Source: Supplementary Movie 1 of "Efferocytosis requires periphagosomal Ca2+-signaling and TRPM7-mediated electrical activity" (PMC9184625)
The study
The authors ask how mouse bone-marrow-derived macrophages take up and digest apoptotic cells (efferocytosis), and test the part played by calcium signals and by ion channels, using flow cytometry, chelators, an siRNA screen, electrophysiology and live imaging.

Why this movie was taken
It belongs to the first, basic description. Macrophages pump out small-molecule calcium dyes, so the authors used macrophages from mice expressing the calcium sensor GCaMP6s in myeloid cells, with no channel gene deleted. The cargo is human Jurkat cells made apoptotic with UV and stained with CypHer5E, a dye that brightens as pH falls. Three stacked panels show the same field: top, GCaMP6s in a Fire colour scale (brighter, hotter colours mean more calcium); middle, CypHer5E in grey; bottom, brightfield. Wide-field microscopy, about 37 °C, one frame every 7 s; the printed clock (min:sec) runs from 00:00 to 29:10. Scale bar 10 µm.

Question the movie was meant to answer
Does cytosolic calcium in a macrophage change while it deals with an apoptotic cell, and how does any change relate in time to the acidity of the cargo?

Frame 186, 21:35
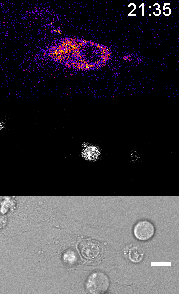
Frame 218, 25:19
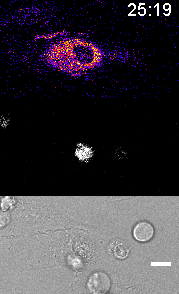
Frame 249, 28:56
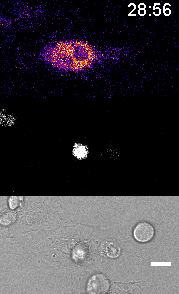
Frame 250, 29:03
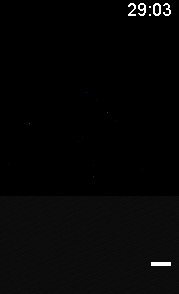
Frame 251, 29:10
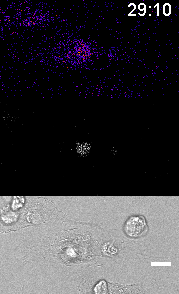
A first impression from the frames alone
Phagosome shrinkage is mostly complete before the slow calcium peak. Seen: the GCaMP6s-free hole narrows from about 10 to 8 µm, mostly by 26:36, whereas GCaMP6s peaks only at 27:25-27:32, most strongly in the rim. If the phagosome were spherical, that diameter change would mean losing roughly half its volume. Inference: the order argues against peak calcium driving the shrinkage. It allows the reverse: fluid, ions or stored calcium leaving the shrinking phagosome may feed the surrounding cytosol. Concentrating the dye could also explain part of the late CypHer5E brightening without any further pH fall. Calcium was already climbing gently beforehand, so the order is suggestive only.

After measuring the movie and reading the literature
Engulfed corpse compacts as the cell's calcium rises
In the one macrophage filmed, the compartment holding a swallowed dead cell lost an estimated 40 to 70% of its volume over about three minutes, starting at about the same time as a slow calcium rise and nearly finishing before calcium peaked, while the acid-sensitive dye grew brighter at its centre, perhaps partly because it was packed closer together.

This rests on one phagosome in one cell (1 of 1), and the tests that would settle cause (3D volume, ratiometric calcium, pH-insensitive dye, channel block) cannot be run on this file.

What is seen: between about 24 and 27.5 minutes the compartment holding the swallowed Jurkat cell gets smaller. The GCaMP6s-free hole falls from 10.5 to 7.1 µm, with onset at frame 209 in 6 of 6 measurement settings. The cargo shrinks in the CypHer5E channel too, by a clipping-independent contour from 10.2 to 8.5 µm. Neighbours stay in focus, simulated clipping is too small to explain it, and the hole does not re-open when calcium falls. A sphere would have lost 40-70% of its volume; a 2D movie cannot exclude a change of shape or tilt.

The reader's order is half right. At 26:36 shrinkage is 78-86% done, and at the calcium peak 90-94%. But whole-cell calcium starts to rise at frame 208 (205-211), shrinkage at 209 (208-211), and the half-points are 223-224 for the hole and 224-226 for rim and whole-cell calcium. Comparing one end with another peak exaggerated the lag. The order argues only against the calcium peak as cause.

The rise is mostly cell-wide: rim over body goes from about 1.0 to 1.16-1.19. Escape of phagosomal calcium is possible but untested, and a review says luminal calcium is not involved in macropinosome shrinkage.

Packing may explain some late CypHer5E brightening. The core rises from about 168 to 247 while the displayed sum is almost flat. Against this, more than half of the spot is clipped by then, and another CypHer5E object at the left edge also brightens. The authors' plotted step at this time could be partly compaction; that is inference.

A confound was missed: a second corpse slides from about 9 to 2.5 µm from the cargo centre, with its half-point at frame 222. It tracks shrinkage as closely as calcium does, and could press, tilt or stimulate the cell.

The paper shows this cell in Fig. 1d-f and plots both signals; I found no measure of phagosome size there, in Figs 8 and 9, in Supplementary Fig. 6 or in the passages read. Acid-dependent vacuole shrinkage with dye concentration is known for macropinosomes in the same cell type. What is left as new is the timing against calcium in one corpse phagosome: a new case of a known kind, cause unresolved.

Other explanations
Rivals overlap and do not sum to 1. (1) Second corpse drives or mimics it, about 0.25. For: bright refractile corpse goes from about 9 to 2.5 µm from the cargo centre, onset frame 202, half-point 222, as close to the hole's half-point as calcium is; it could press, tilt or stimulate the cell. Against: no second GCaMP-free hole seen; the cargo's own CypHer5E contour shrinks; the microscope is an Axio Observer, an inverted stand (established knowledge), so a corpse on top need not lie in the fluorescence path. (2) Rotation or height change of a non-spherical phagosome, about 0.2. For: cell outline contracts; the cargo has a side bud that becomes indistinct. Against: both diameters stay down. 3D was not available, so it is not excluded. (3) Phagosome contents feed the cytosol (finder), about 0.1. For: shrinkage is not later than calcium; fixed ring and rim precede the body by a few frames; rim/body rises slightly. Against: calcium begins to rise together with shrinkage, body rises nearly as much, and a review says luminal Ca2+ is not involved in macropinosome shrinkage. (4) Calcium drives shrinkage, about 0.15: only the peak is late; a rising signal could act. (5) Clipping/blur artefact, below 0.05: simulated, too small. (6) Cell thickening alone explains the GCaMP rise, about 0.05: summed signal about doubles, though the sensor is not ratiometric.

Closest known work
Nearest: PMC9203271 (opened, passages): in mouse BMDMs macropinosomes shrink to about 20% of volume within 10 min through TPC Na+ and ASOR/TMEM206 Cl- exit, with luminal acidification, and luminal dye fluorescence rises about 50%. Same: acidic vacuole shrinks in a macrophage and concentrates its dye. Left as new: a corpse phagosome, and its timing against cytosolic calcium, in one cell. PMC9630563 (opened, passages): review; luminal Ca2+ not involved in macropinosome shrinkage. PMC9184625 (source, opened): calcium and acidity, no size. PMC7612538 (opened): no match for shrink, volume, size or calcium. Seen only as abstract openings: PMC7360967, PMC6978423, PMC9813420. Entotic vacuole shrinkage by PIKfyve is recalled from memory; two searches did not find that paper, so it remains an untested lead.

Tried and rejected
Rejected: clipping/blur as cause of the smaller hole; focus drift; hole size simply following brightness; dependence on one contour level or averaging window (6 of 6 settings agree); thickening as sole cause of the GCaMP rise; a fluid gap around the cargo, suggested by half-maximum CypHer5E, since the clipping-independent contour nearly fills the hole; the early end of cargo shrinkage at frame 222, since the clipping-independent end is 228. Not used: absolute-threshold cell area, mis-segmented at two frames. Faint upper-left area shows no sustained calcium rise (4.3-6.7). Not rejected: second corpse, rotation. Unrun because impossible here: 3D volume, ratiometric calcium, pH-insensitive dye, channel block, other cells.

